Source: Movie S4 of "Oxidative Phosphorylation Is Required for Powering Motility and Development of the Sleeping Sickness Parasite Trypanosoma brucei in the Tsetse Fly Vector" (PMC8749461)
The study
The authors alter the mitochondrial F1Fo-ATP synthase, or remove mitochondrial DNA, in T. brucei (EATRO 1125 AnTat1.1 90:13). They turn stumpy bloodstream forms into insect-stage procyclic forms in culture with cis-aconitate at 27°C, and compare the lines in culture and in tsetse flies.

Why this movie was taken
It is one of four recordings, one per cell line, made at day 6 after differentiation. This line, L262P/WTγ, is the add-back control: one wild-type copy of the ATP synthase subunit γ gene was put back into a line carrying the L262P mutation in both copies. The cells were cultured in low-glucose SDM80 medium at 27°C. Single panel, greyscale microscopy, with no fluorescent marker described and no labels, clock or scale bar. The paper's tracking films used a 10× objective, 50 ms exposure and lasted 20 s; whether this file has the same settings, and the liquid the cells were filmed in, is not stated.

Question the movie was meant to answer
How, if at all, do individual cells of this line move, and do they travel across the field?

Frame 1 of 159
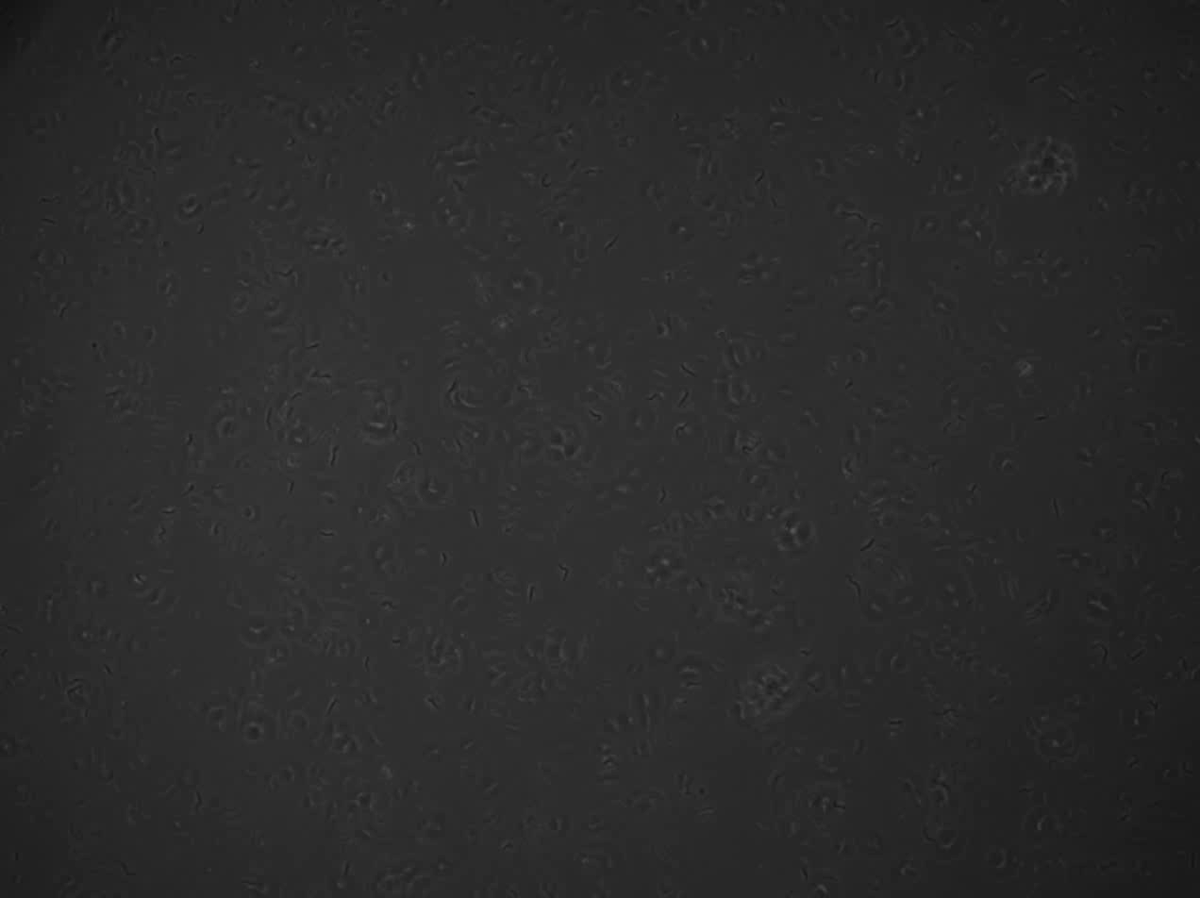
These are day-6 trypanosomes of the add-back line, mostly dispersed as single cells, and the question is whether they have the energy and flagellar drive to swim. Each cell carries one flagellum attached along its body. In procyclic trypanosomes studied elsewhere, dynein motors burn ATP to send bends mainly from the flagellar tip to its base, pulling the twisting cell forward tip first. With little glucose, insect-stage cells normally lean on proline oxidation: the respiratory chain pumps protons, and F1Fo-ATP synthase uses their return to make ATP, its γ subunit coupling rotation to catalysis. L262P in γ is known to loosen that coupling and let cells survive without mitochondrial DNA. One wild-type γ copy should restore at least part of the coupling, provided the mitochondrial DNA encoding Fo subunit a and respiratory-chain subunits is still present.

The in-focus cells are slender, and many are bent or S-shaped, which fits flagellated cells caught mid-beat but could equally be the resting curvature of still ones. Others lie above or below focus as soft rings, so the population fills some depth of liquid, and a few cells gather in small clumps. Shape alone cannot show ATP supply or viability; displacement in later frames will be the test of swimming.

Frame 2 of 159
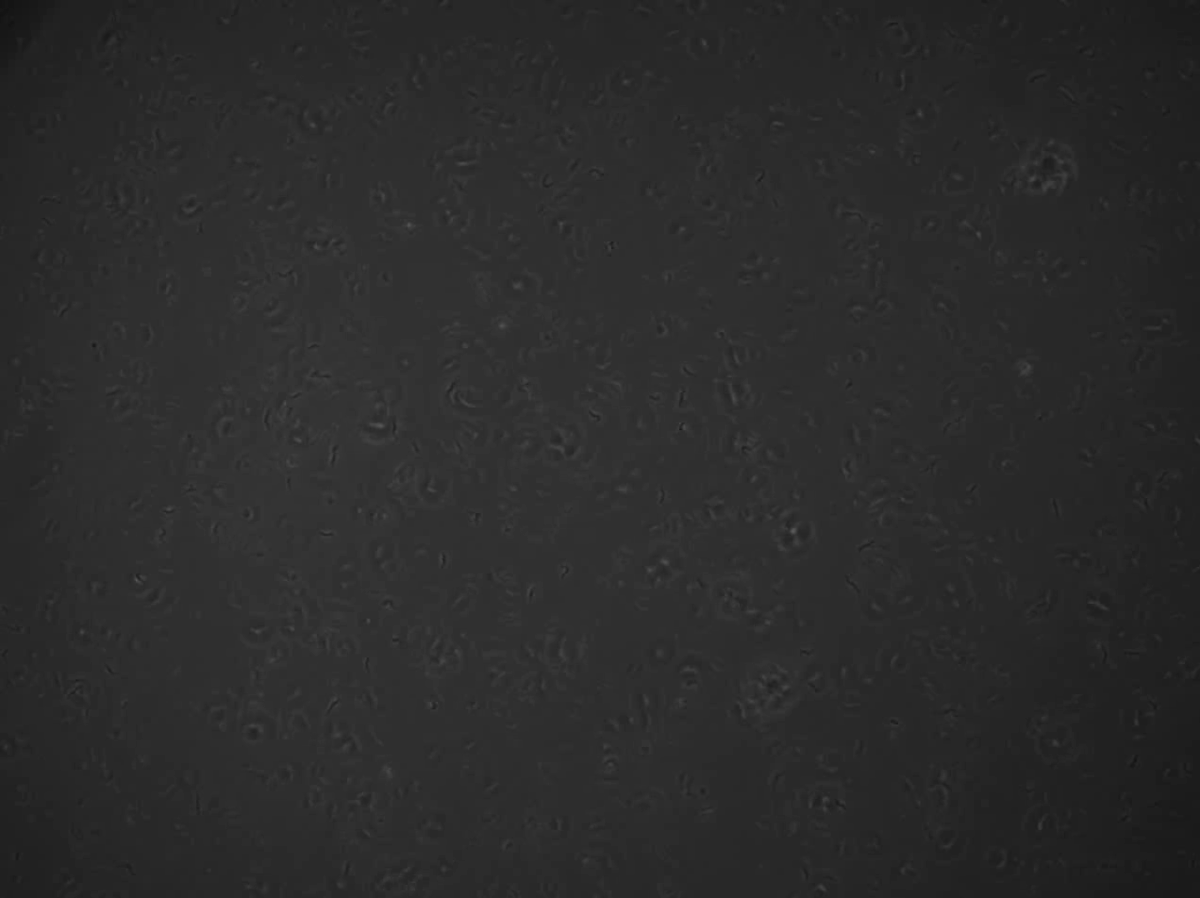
Several cells are driving their flagella: they change body shape within a single frame step while staying almost exactly where they were. One slender, nearly straight cell now looks short and compact, a branched-looking one has become a hook, and a slanted neighbour has swung more upright. Such abrupt refolding and reorientation of separate cells, with the clumps and many neighbours unchanged, is hard to explain by drift of the liquid. For these cells it favours active beating over the resting curvature left open earlier, so axonemal dynein probably has ATP to spend, although the source could be oxidative phosphorylation or substrate-level phosphorylation. The shortened outlines probably combine bending with the cell rolling or tipping out of the focal plane.

Travel is not yet answered. If this file also spans 20 s, the step is about 0.13 s, in which a procyclic cell swimming at typical speeds would move only a micrometre or two. Cells that look unchanged may be inactive, or caught at a similar phase of the beat.

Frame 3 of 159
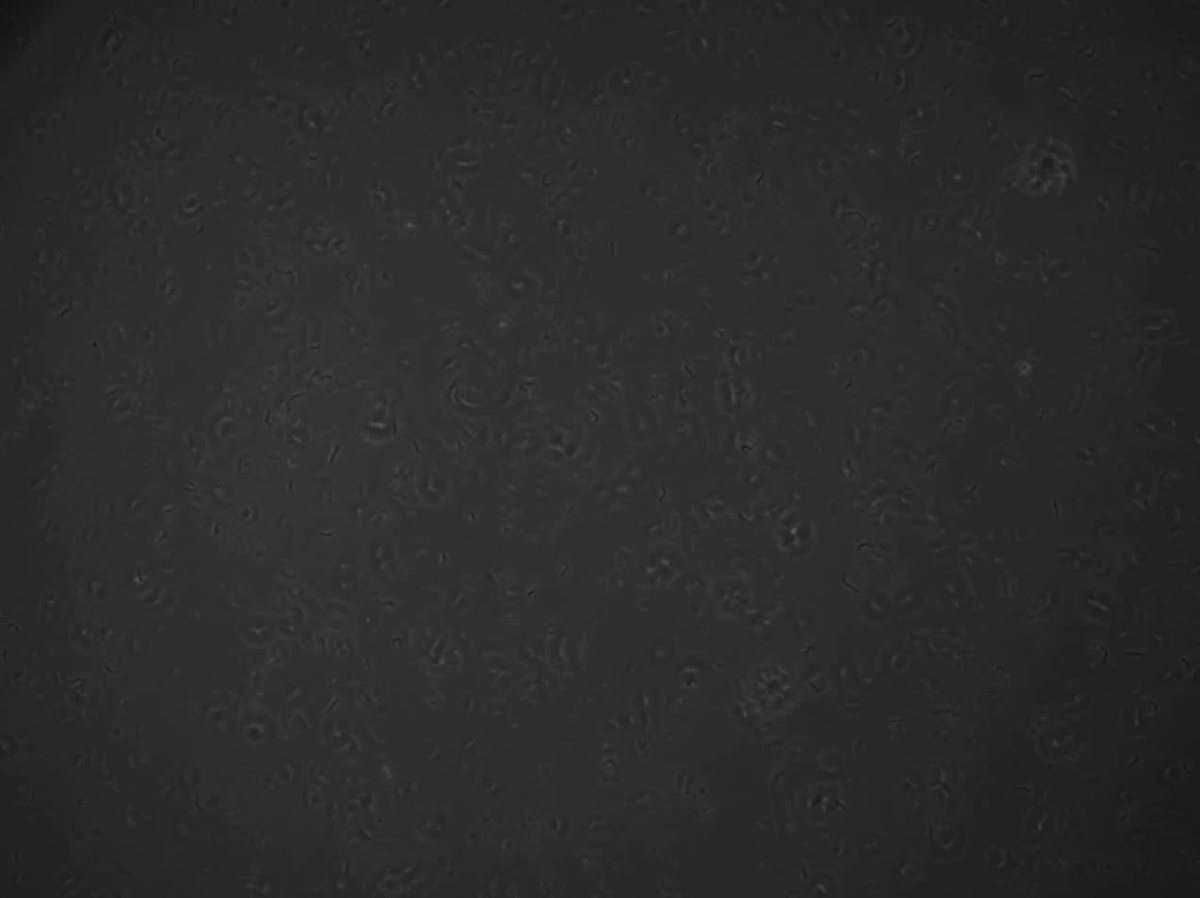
The flagella keep bending the cells without yet carrying them anywhere. One compact cell has opened into a thin rod, a kinked one has straightened, and an upright one has shortened and tilted, each still centred almost where it was. Because neighbours change in different ways while the clumps hold their place, each cell is probably driven by its own axoneme, with dynein sliding on one side of the flagellum and then the other, rather than by flow. Lengthening in some cells and shortening in others also fits beats sampled at different phases, although rolling would look similar.

A few dark outlines have faded and others have sharpened, probably as cells tilt or shift slightly in depth, so their disappearance should not be read as swimming away. This step again supports active beating in part of the population, but it does not show travel, and the beating alone does not show that oxidative phosphorylation supplies the ATP.

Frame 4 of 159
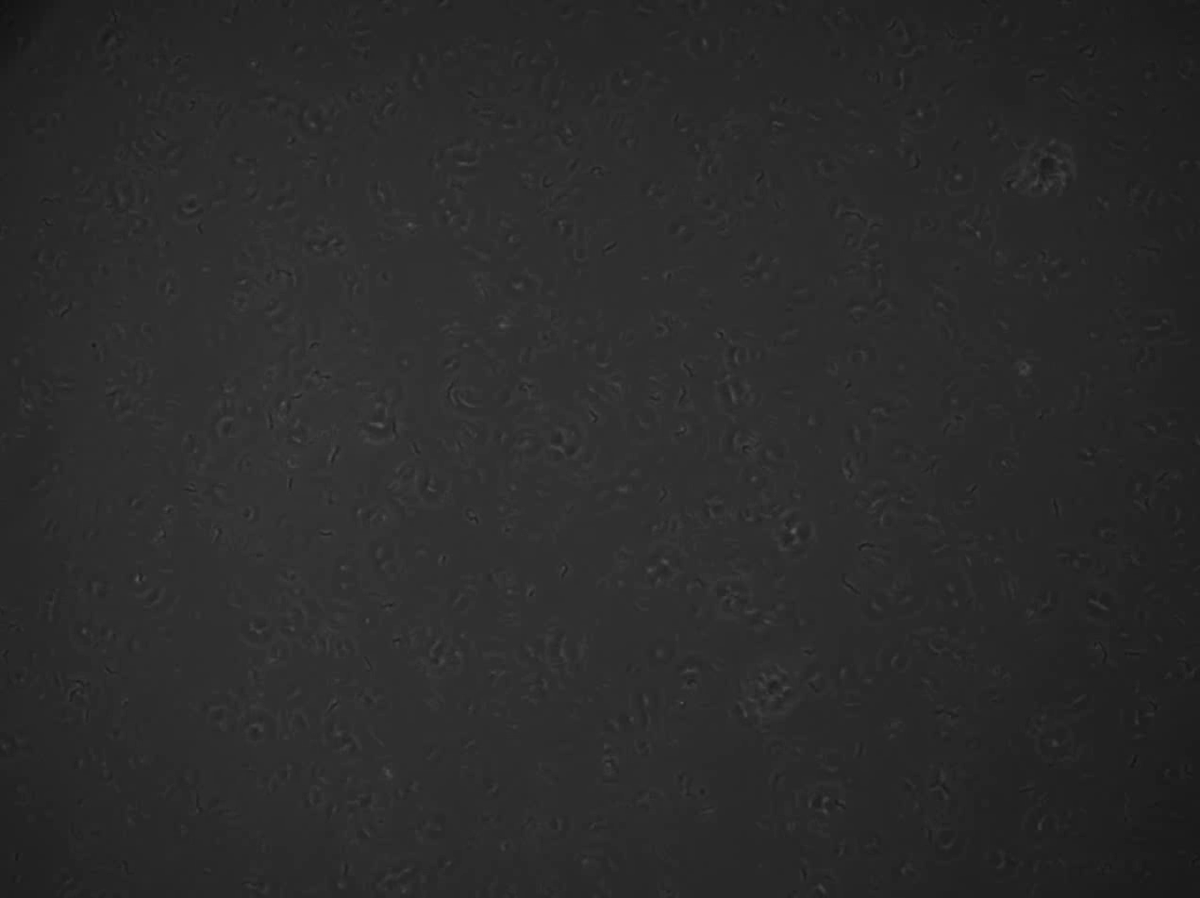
The cells are still turning and folding, and over three frame steps their net displacement is too small to tell a run from turning on the spot: half of the trackable cells have moved less than a tenth of a body length, and nine in ten less than about a quarter. One faint, upright cell has become a darker, slanted rod centred almost where it was. A slender cell has folded into a compact hook, and another small outline has opened into an arc. Nearby kinked cells and the clumps barely change, so a shared current is a poor explanation.

In other work, procyclic cells swim persistently when bends run from tip to base, while a switch to asymmetric base-to-tip waves starts a tumble that reorients them (PMC9536576). Either could be occurring here, but the frames are too coarse to show which way the bends travel. The sharpening of some cells and fading of others again probably reflects rolling or tilting through focus. If the file lasts 20 s, only about 0.4 s has passed, too little to rule out swimming.

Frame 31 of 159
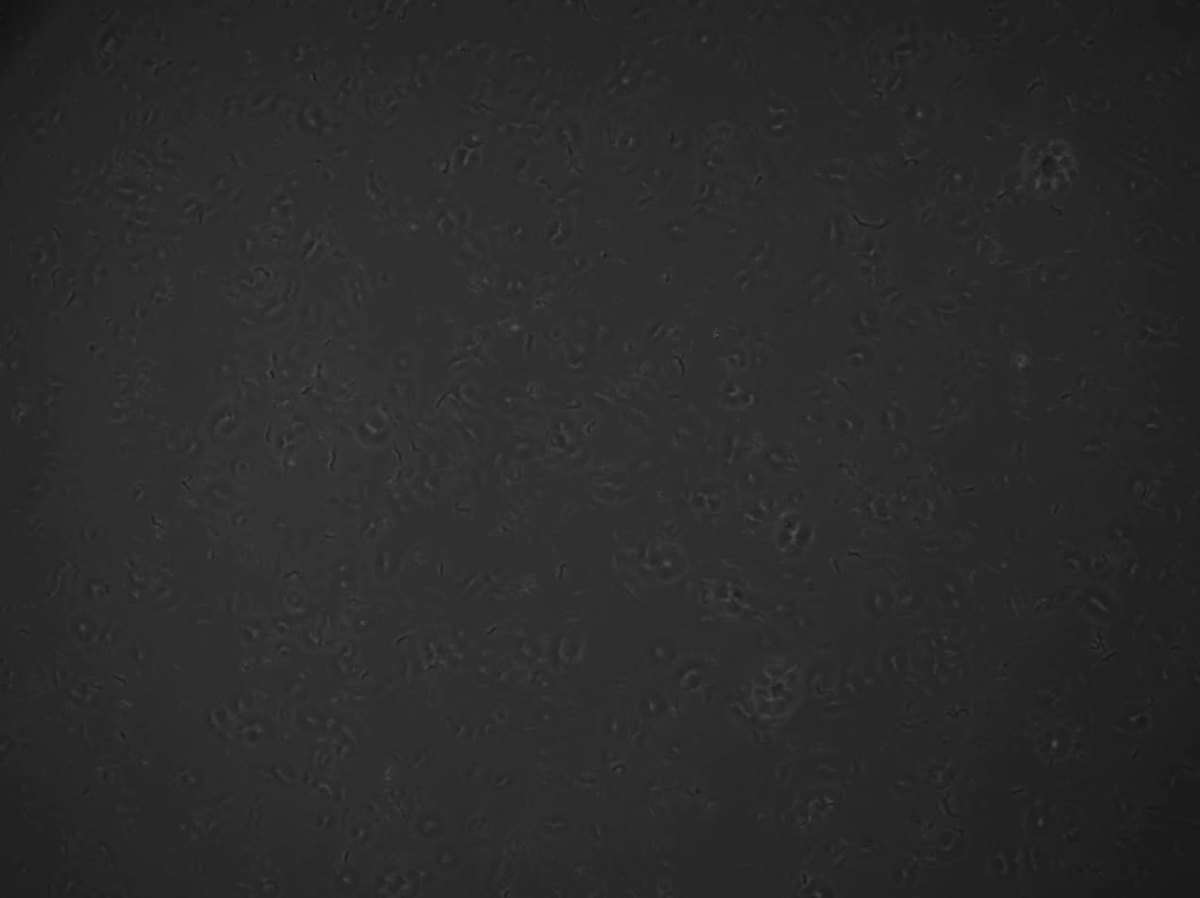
Part of the population is now swimming, because flagellar bending adds up to steady, nearly straight displacement. Followed frame by frame since frame 4, about two-fifths of the in-focus single cells have moved more than half a body length, while about a third have barely left their sites. One slender cell near the bright body below the upper clump covers about one and a half body lengths in a straight line, and a faster cell far from it covers roughly two and a half. The bow-shaped cell, in focus from the start, slides about three-quarters of a body length along its own axis.

The swimmers head in different directions and the large clumps hardly move, so this is self-propulsion rather than a current. Persistent tip-to-base waves probably power the runs, as in other procyclic cells. A small kinked cell near the centre keeps refolding at one site, so its bends are probably reversing or irregular, or it is held by the surface. If the file lasts 20 s, about 3.4 s have passed since frame 4, so runs of this length are modest but clear. The flagella of these cells have both the power and the coordination to travel.

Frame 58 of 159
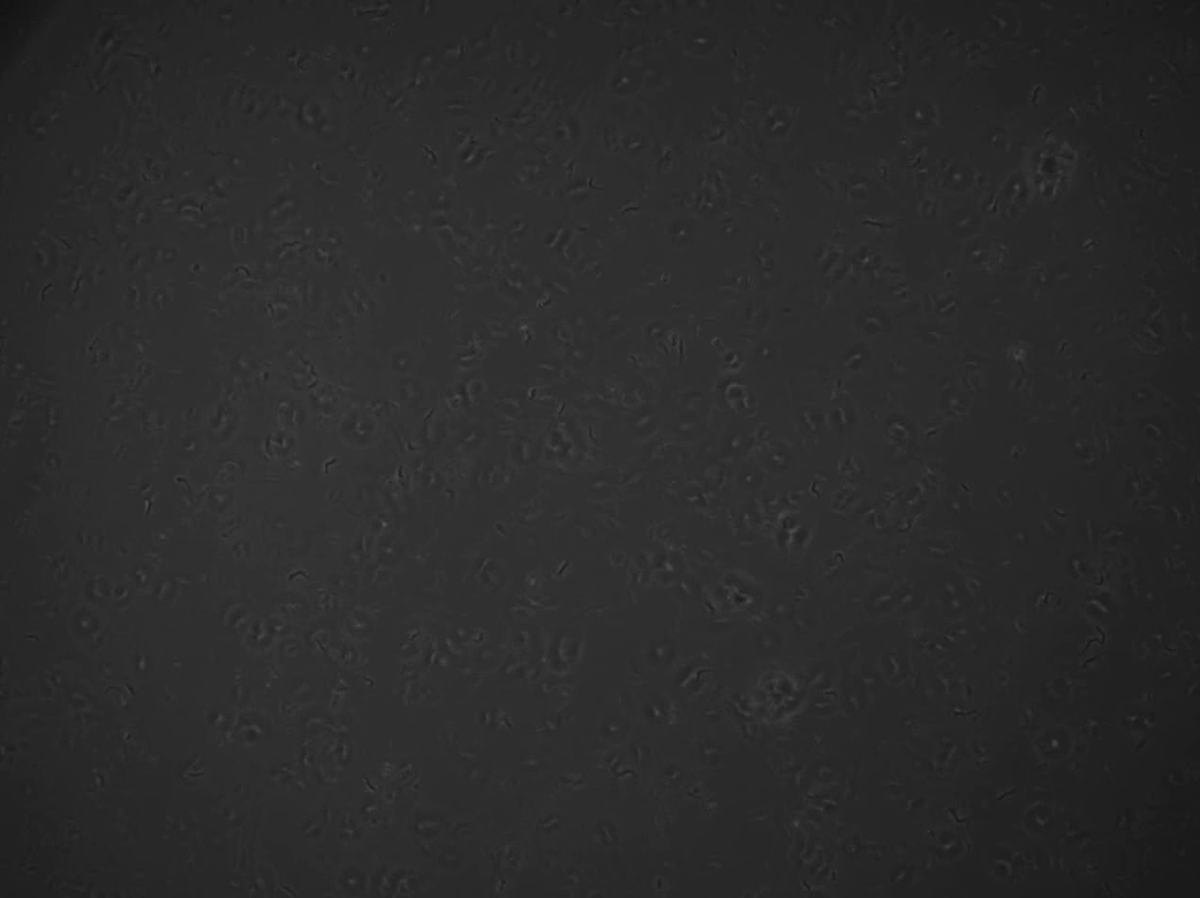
The population stays split between cells that swim and cells that beat on the spot. A kinked cell near the centre has straightened into a slanted rod at the same site, and a hooked cell well to its left has only refolded. The bow-shaped cell, by contrast, has straightened into a slender rod and travelled about one body length further along the same line. The swimmer near the bright body adds well over a body length on its earlier heading, and the fastest cell followed covers more than two before blurring against an out-of-focus neighbour. Again about two-fifths of tracked single cells move more than half a body length.

Because runs keep their heading over many beats, these flagella probably sustain one wave direction, whereas the lingering cells spend similar dynein work on bends that reverse, cancel or act against a surface. The large clumps barely shift and the runs point in many directions, which weakens flow. The bright body creeps by less than half a body length, so a weak local drift or pushing by beating cells remains possible there. ATP output itself remains unmeasured.

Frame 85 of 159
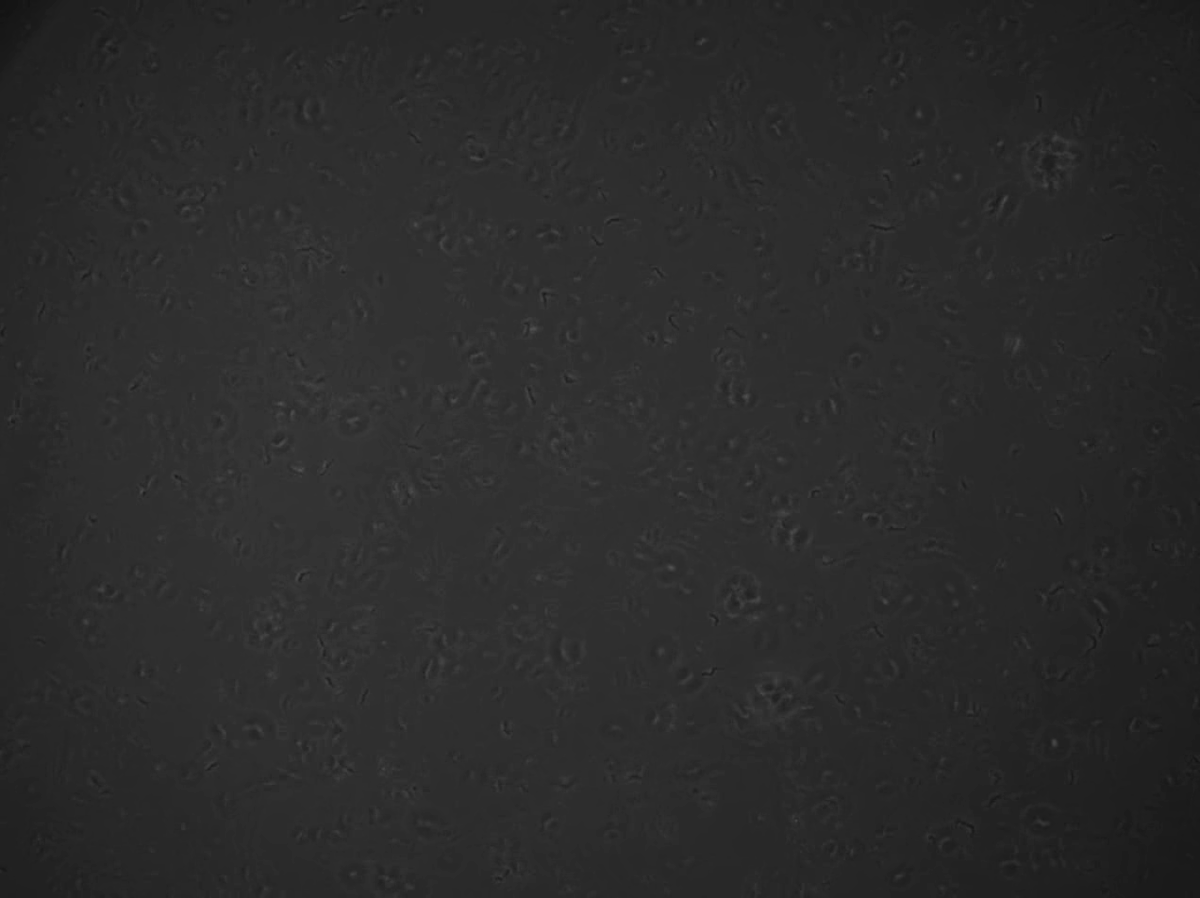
Runs and local beating continue side by side. A long wavy cell, to the right of the central group, moves more than a body length while bending, the swimmer near the bright body adds another one and a half, and a slender cell moves away from the small clump just above the lower large one by about two-thirds of a body length. The bent cell left of centre, now nearly straight, has stayed at its site, and over the latest steps another cell goes from hooked to straight without leaving its place. About two-fifths of tracked single cells again move more than half a body length and about a third hardly move, so the balance between the two behaviours has not changed.

Dynein is therefore active in both groups, and what differs is probably how long each flagellum holds one wave direction, or whether the cell touches a surface. The slanted rod near the centre has gone from its site, by swimming or by leaving focus. The small clump above the large one began as a loose group and is now a compact rosette without relocating, probably because its members adhere while their flagella pull against each other, though focus could contribute.

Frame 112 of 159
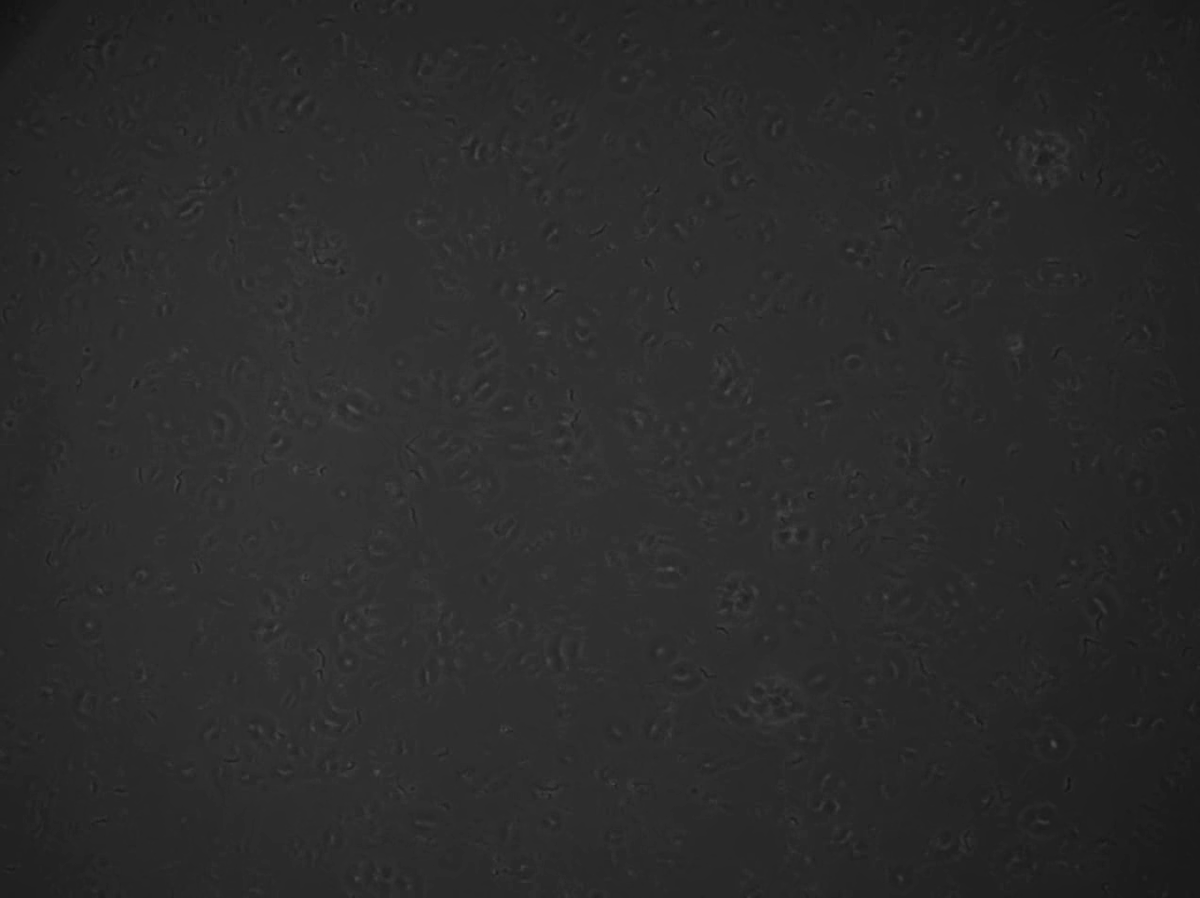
The cells keep beating and swimming with no visible loss of vigour: the shape change per frame and the share of cells that travel are the same as before, so dynein's ATP supply is probably holding up over this recording. If the file lasts 20 s, about 14 s have passed. Near the centre, a kinked cell straightens into a slanted rod while its neighbour curls from rod to hook, both over the last few steps and without leaving their sites. The nearly straight cell left of centre is also still near its place, bent again.

Other cells run. The long wavy cell advances another body length or so on the same heading, and below the central group a slender rod comes into clear focus and swims about one body length away from it. Just above that rod, two short cells seen separately before now meet end to end and look like one V. The swimmer beyond the bright body adds a further one and a half body lengths. Successive runs on one heading point to sustained forward beating, while the lingering cells are probably reversing or tethered. The lower large clump barely moves, and the upper one creeps by no more than about half a body length, which weakens flow as the cause.

